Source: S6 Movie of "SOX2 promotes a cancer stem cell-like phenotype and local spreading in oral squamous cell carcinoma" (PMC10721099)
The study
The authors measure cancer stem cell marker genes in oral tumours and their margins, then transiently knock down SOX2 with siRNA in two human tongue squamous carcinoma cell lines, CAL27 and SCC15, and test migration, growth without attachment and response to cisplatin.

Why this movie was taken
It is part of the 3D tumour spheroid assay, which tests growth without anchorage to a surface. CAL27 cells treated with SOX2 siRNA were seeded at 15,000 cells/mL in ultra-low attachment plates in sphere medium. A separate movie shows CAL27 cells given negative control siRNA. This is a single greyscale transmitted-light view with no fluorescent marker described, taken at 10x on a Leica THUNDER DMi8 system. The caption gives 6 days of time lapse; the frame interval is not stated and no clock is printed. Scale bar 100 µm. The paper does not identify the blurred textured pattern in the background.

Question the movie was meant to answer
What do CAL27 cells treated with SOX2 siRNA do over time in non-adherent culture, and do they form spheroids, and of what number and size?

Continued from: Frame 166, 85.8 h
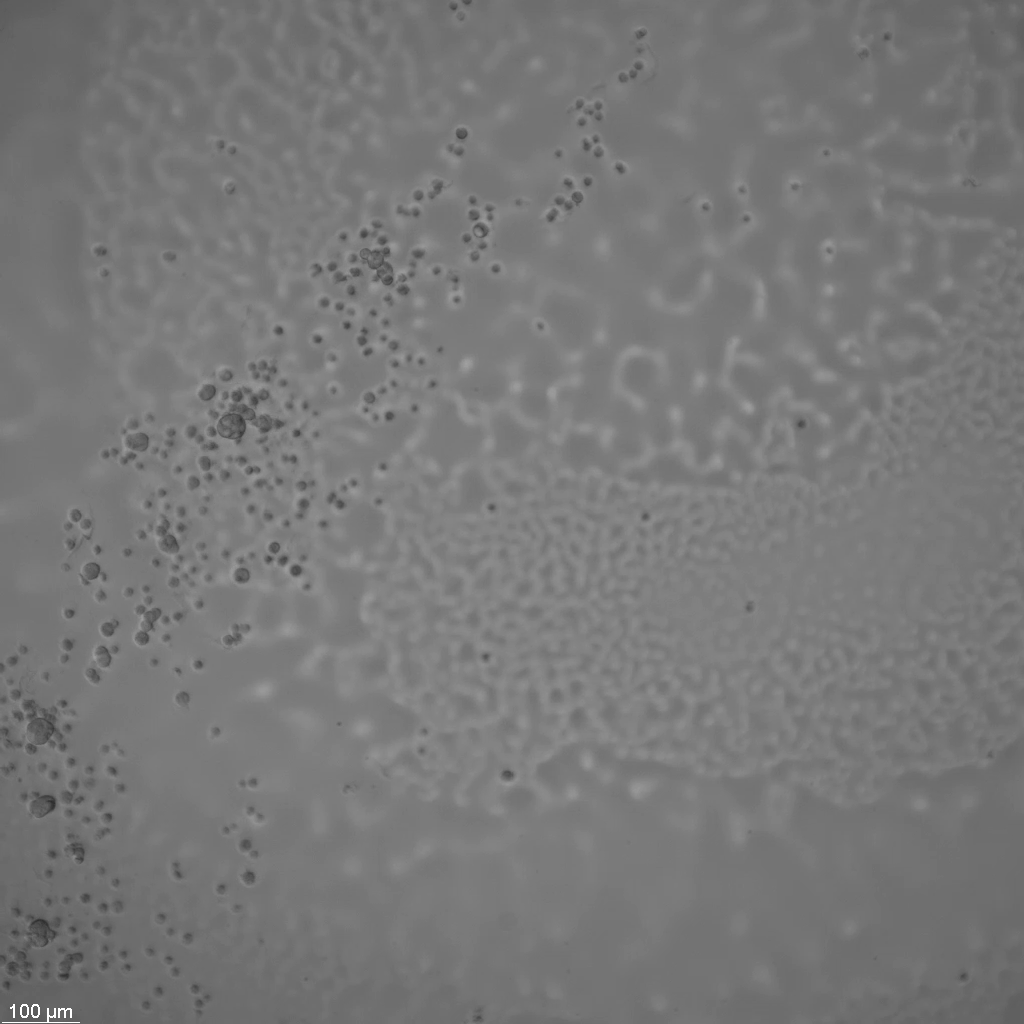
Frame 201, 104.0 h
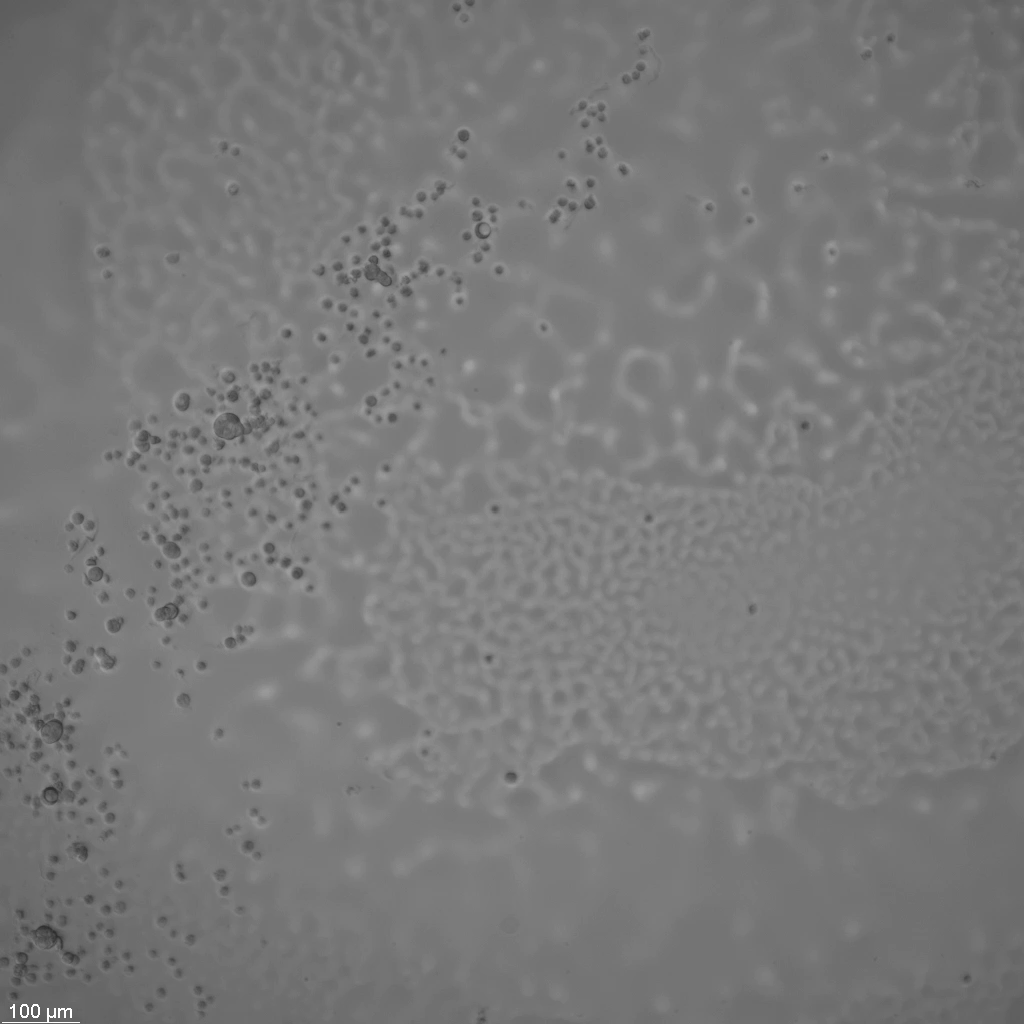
The CAL27 cells now keep one sphere intact for many hours, while other groups still shed or exchange cells. The main mid-band core stays round and just under 40 µm across throughout these 18 h, its longest stable spell so far, so its cell–cell contacts have probably matured. It does not visibly enlarge, which is evidence of cohesion rather than clonal growth. A round neighbour pulls about 35 µm away within the first few hours, and a smooth body further out opens into a lumpy cluster by about 98 h.

The branched group lower in the band shifts, passes through a two-lobed form and tightens by 104 h. A lower oval instead shrinks to a small ringed body with cells beside it, so shedding is likely. The upper ringed cell now has a bold rim and pale centre. With rings in more bodies, vacuolation or entosis gains weight, and vacuolation could signal stress. Scattered singles stay small and I see no division.

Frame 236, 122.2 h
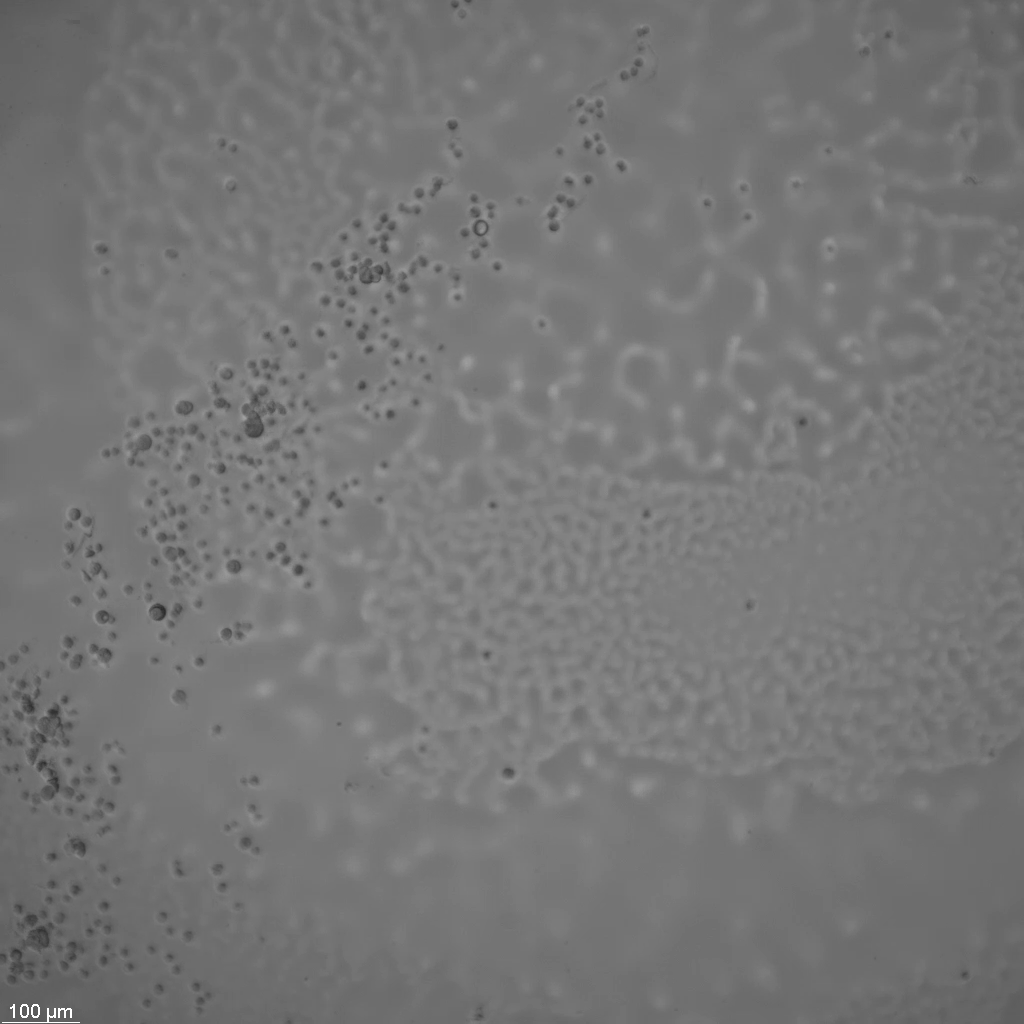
The CAL27 cells lose their best spheres over these 18 h, as compact cores break back into smaller units. The main mid-band core stays round through about 110 h, then stretches into lobes by 113 h and becomes a lumpy cluster. By 122 h it is a compact body only about 25 µm across, with distinct cells beside it. I was therefore wrong at 104 h that its contacts had probably matured. The big sphere and the ringed body further down the band also open into irregular groups, around 113–116 h.

Cells probably regain separate cortices as adhesion weakens, though stress or death inside the cores could loosen them too. Cohesion persists elsewhere: one two-lobed body rounds up, reopens, then rounds again with a bold rim, and a lumpy group at the band's edge smooths. The upper ringed cell keeps its pale centre, favouring a stable vacuole or enclosed cell. Singles remain small, and I see neither division nor clonal growth.

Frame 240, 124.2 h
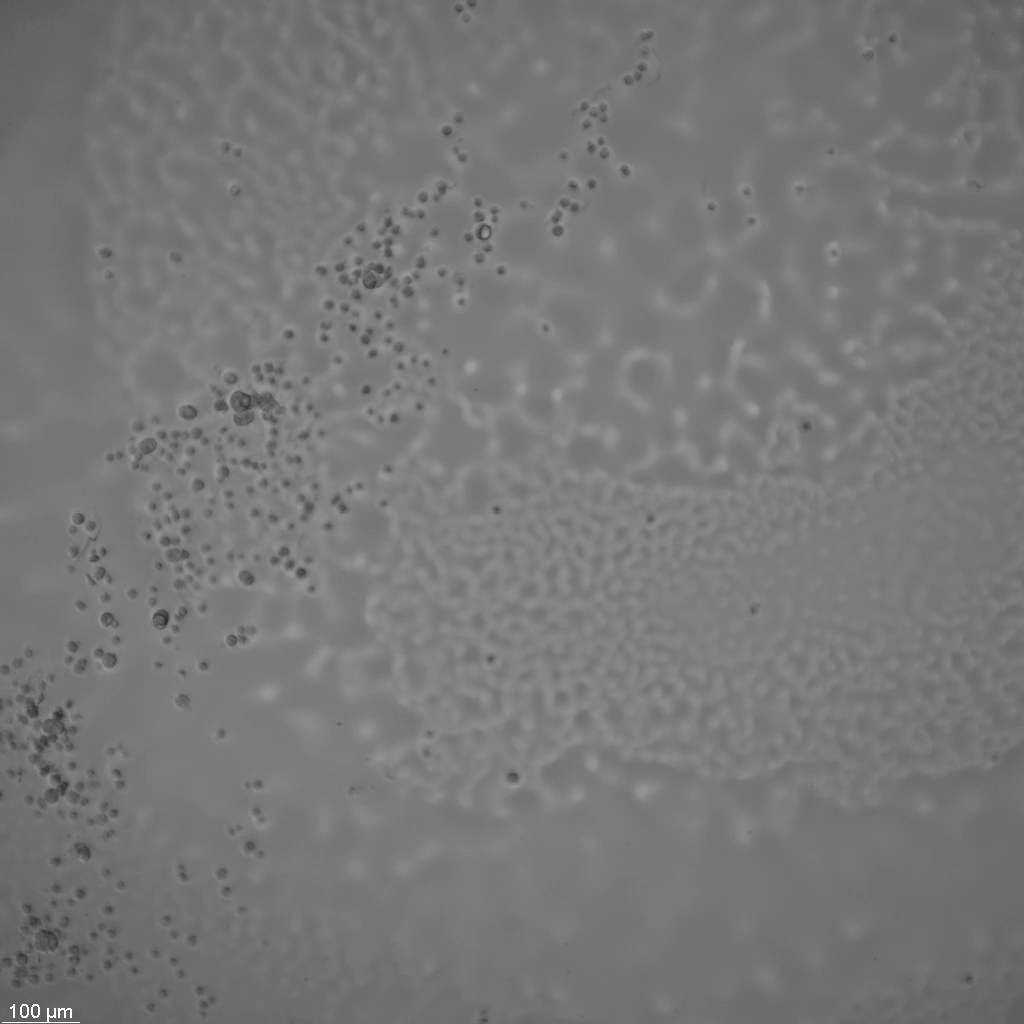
The CAL27 cells in the main mid-band group regather in one fast step and then hold. Within the first half hour, the compact body and the column of cells above it become a cluster about 60 µm across, made of several lobes 25–30 µm wide, which keeps nearly the same layout afterwards. That is far too quick for proliferation, so cells probably swung sideways, were pulled in over existing contacts or unstacked from depth. The dispersal I described at 122 h was therefore not final, and outline size is a poor guide to cell mass here.

The bold-rimmed body lower in the band alternates between round and two-lobed every half hour or so. A pair of cells turning about each other explains this better than the repeated rounding and reopening I described, though an enclosed cell remains possible. The lowest aggregate tightens into a rounder core. Most singles hold still, and I see no convincing division or clonal growth.

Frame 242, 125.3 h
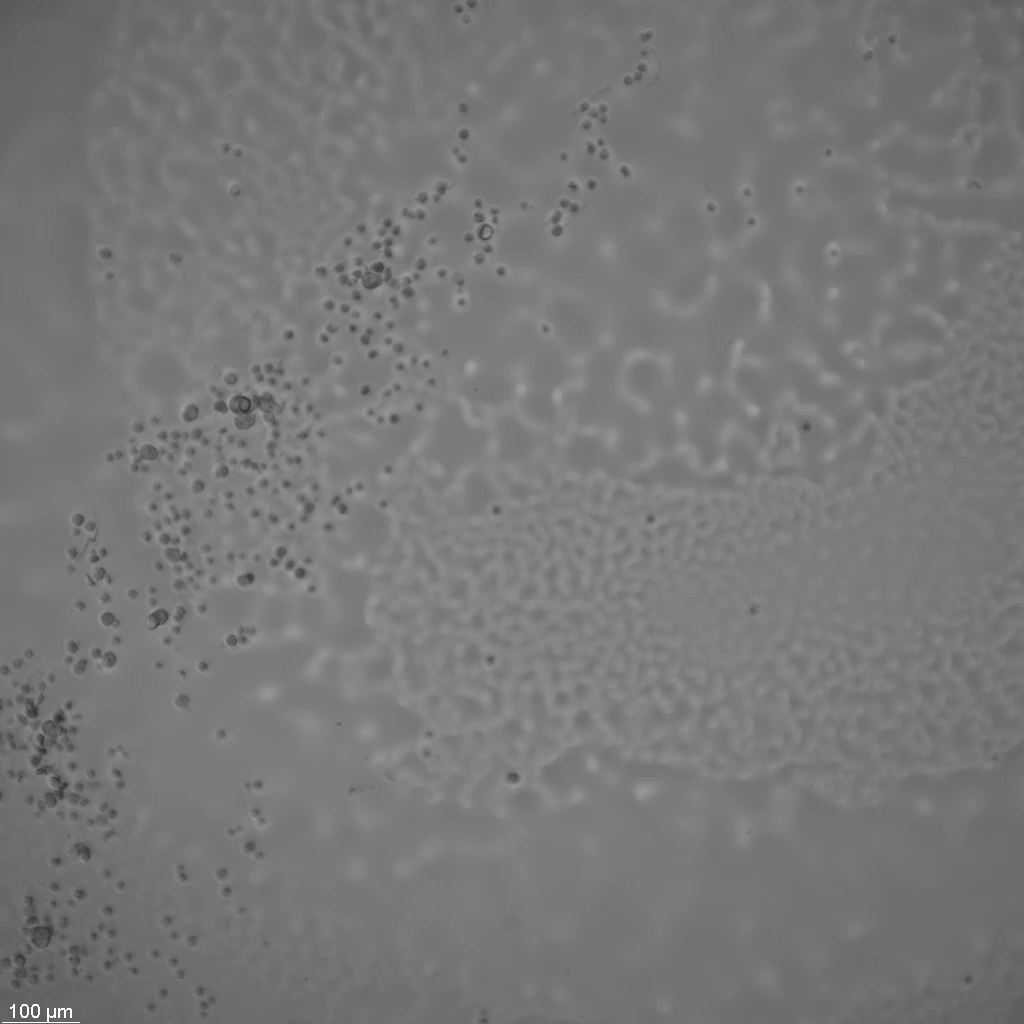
The CAL27 cells keep turning and sliding within groups that otherwise hold together, so contacts can persist while cells change places. The bold-rimmed body lower in the band separates in outline by stages: its two overlapping circles shift apart at half an hour, then lie side by side along a slant. That stepwise change strengthens the case for two cells turning about each other and weakens entosis there. An oval nearby likewise resolves into two joined cells, one darker; with no furrow seen, turning or loosened contact is likelier than division.

The main mid-band cluster keeps its lobes, and one of them shows a bold inner circle, which could be overlap, a vacuole or an enclosed cell. A smooth oval beside it swings more upright. Slipping adhesions and cortical contractility probably drive these moves within groups. Toward the upper end of the band the motion is different: fixed singles stay put while what looks like one loose dark cell turns up 40–50 µm away in each frame, briefly beside them, without gripping. Flow probably carries it, so not every movement here is cell-driven. I see no growth, and most singles stay still.

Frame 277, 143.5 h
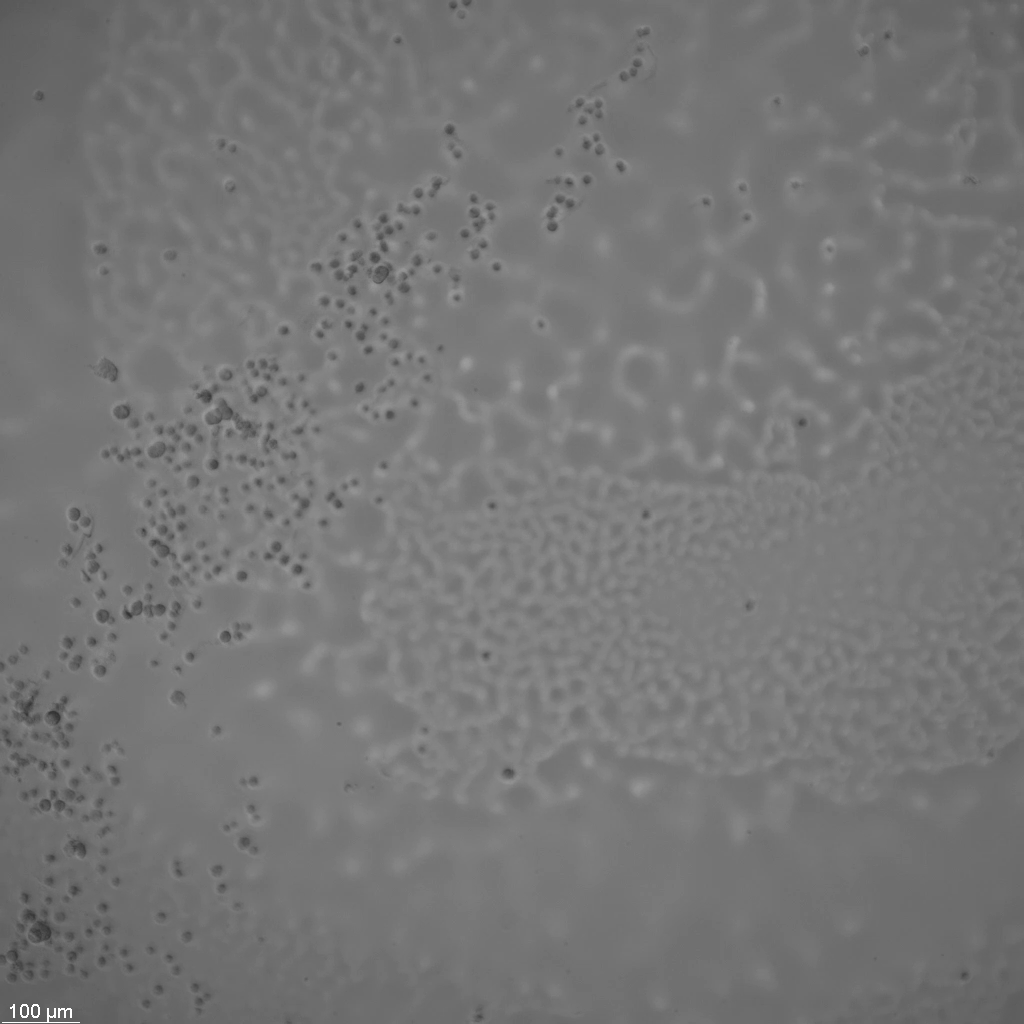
The CAL27 cells end six days still rearranging, without a large or lasting spheroid. The main mid-band cluster spreads into a slanting chain by about 134–137 h, then loses material abruptly. Between 140.4 and 141.4 h its round neighbour is carried roughly 80 µm outward, and a granular clump, first seen free partway along the same course, comes to rest outside the band; the cluster left behind is smaller and lobed. Nearby singles hold still. A brief flow or jolt sweeping off weakly held bodies fits this better than contact pulling, and the clump probably broke from the cluster rather than settling from above.

The two turning cells lower in the band open by 131.5 h into a short row with neighbours, which then holds, so contacts can last without compaction. The upper ringed cell, still about 20 µm across near 134 h, shrinks by 136–138 h and by 140 h is a small granular remnant in the same place. That fits rupture or collapse, probably death, rather than detachment, so its apparent stability was temporary.

I see no division, and the singles stay small. Cohesion survived siRNA treatment, but clonal growth remains unsupported; only the control can tie this to SOX2.

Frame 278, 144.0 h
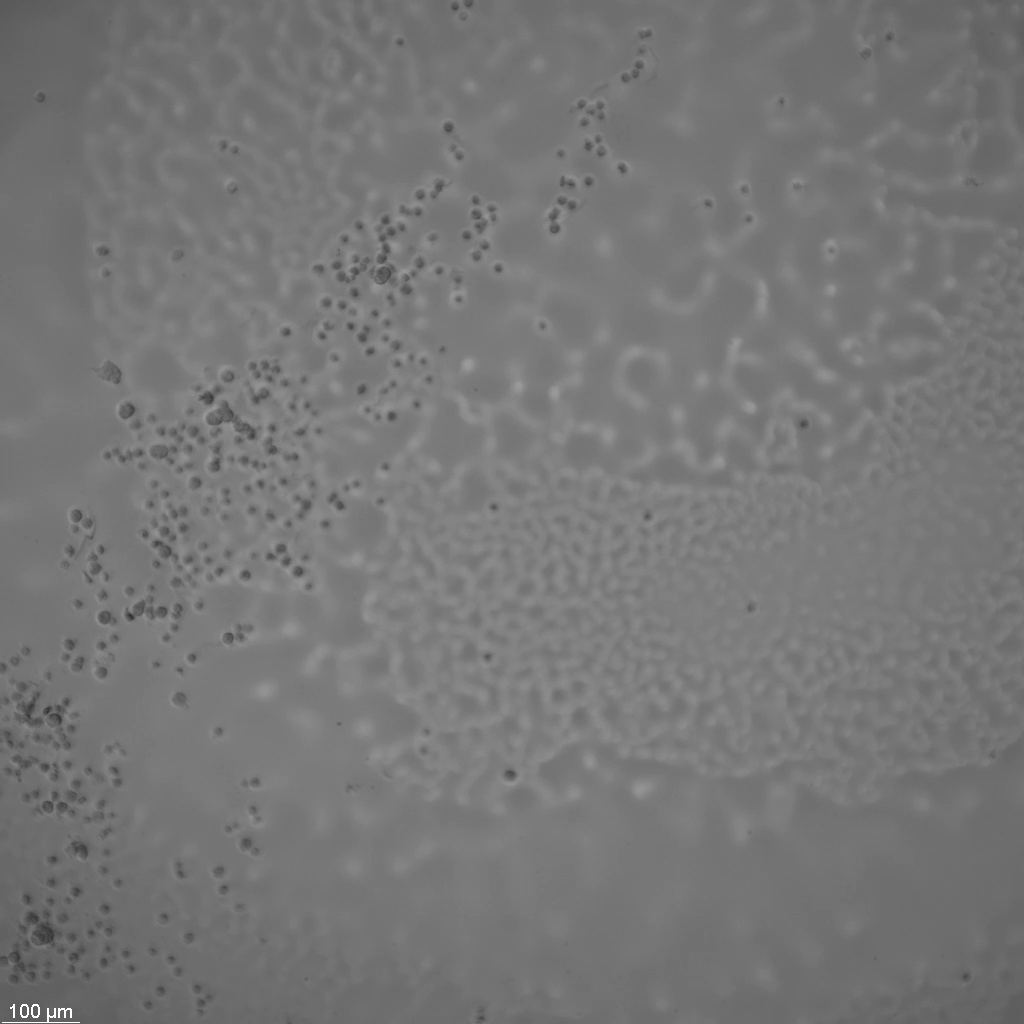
The CAL27 cells pull in loose strands but do not enlarge in this last half hour. A short column below the main mid-band cluster draws down onto the round cell at its foot, and a strand to its side also shortens onto a single cell, while the cluster keeps its lobes. Retraction over lasting contacts probably explains this, although cells turning into depth would look similar. A nearby oval flattens and looks two-lobed, again more like turning than division.

The ragged clump outside the band and its round neighbour stay almost where they were, so their displacement was not steady. The clump's granular, fringed surface could mean blebbing or dying cells, but needs a viability marker. The bold-rimmed body with an inner outline in the uppermost group is a different one from the upper ringed cell, whose granular remnant still lies among its unchanged neighbours. Most singles stay small and still: cohesion persists, clonal growth remains unsupported.

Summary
Detached CAL27 cells lack substrate anchorage, so contacts with one another are their main alternative support. Rounded singles and loose patches at 0 h drew into strands by 3–6 h and knots by 9 h. By 18 h the largest clusters reached about 60–90 µm, too fast for division to explain, so this was aggregation. Cadherin-type adhesion and actomyosin tension probably drove it.

Compaction was local and reversible. Around 50 h, two cores rounded into spheres of about 40 µm. The mid-band core loosened by 57 h, re-formed, stayed round from about 86 to 110 h, then broke into lobes by 113 h. Cells turned, slid and exchanged neighbours throughout, though flow moved some loose bodies.

Seen across the whole movie, the half-hourly fluctuations hide a net trend: aggregation in the first 9 h, then dispersal that was fastest over the next day and a half. Loose singles in the band rose from about 70 to 185 by 50 h and then stayed near 190–200. The area covered by cells fell by roughly a fifth to a quarter between 6 and 142 h, though stacking hides some. I saw no convincing division.

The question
These cells aggregate, but I see no large, lasting spheroid. Multicellular bodies wider than about 28 µm number about 20 at 3–9 h, 14 at 26 h, 9 at 50 h, 8 at 104 h and 4 at 142 h. The largest shrinks from about 60 µm to under 40 µm in equivalent diameter.

The control movie differs. Its cells round into smooth spheres by 18 h, the largest reaching about 75 µm by 31 h. Bodies above 28 µm hold 54–67% of its cell-covered area from 6 to 142 h; here that share falls from about 60% to 20%. Control covered area rises by about a third. The control also loosens and sheds cells later, so dispersal is not unique to siRNA.

The movie answers the question partly. Aggregation and loss of compact bodies are clear; viability, stacked cell number and division are not. The contrast fits SOX2 supporting spheroids, as sphere formation was impaired by SOX2 siRNA in other work including Cal27 cells (PMC6689034). But these are single fields with different starting layouts, and knockdown is not reported here and probably fades.

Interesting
1. Clusters begin losing cells by about 10 h, well before the control does so visibly. Contacts may fail to mature, or stressed cells may be expelled. I am confident of the early loss, unsure of its cause; unseen division could add singles. Test with a nuclear reporter, z-stacks, E-cadherin imaging and annexin V, in control and knockdown.

2. Some bodies develop a bold rim and pale centre. One in the upper band, ringed from about 45 h, shrinks at 136–138 h and leaves a granular remnant by 140 h, which fits collapse and death of a vacuolated or entotic cell. Other such outlines were turning pairs. Confidence is moderate for collapse, low for the structure. Test by mixing two membrane-labelled populations, with a LAMP1 marker.

3. Isolated cells at the sparse end keep nearly the same pattern and number from 26 to 144 h, and singles that could be followed for days mostly moved only a few µm. They could be arrested, dead or stuck to the surface. I am confident of the stasis, not the state. Test with EdU and annexin V/propidium iodide, then replate them on adhesive plastic.

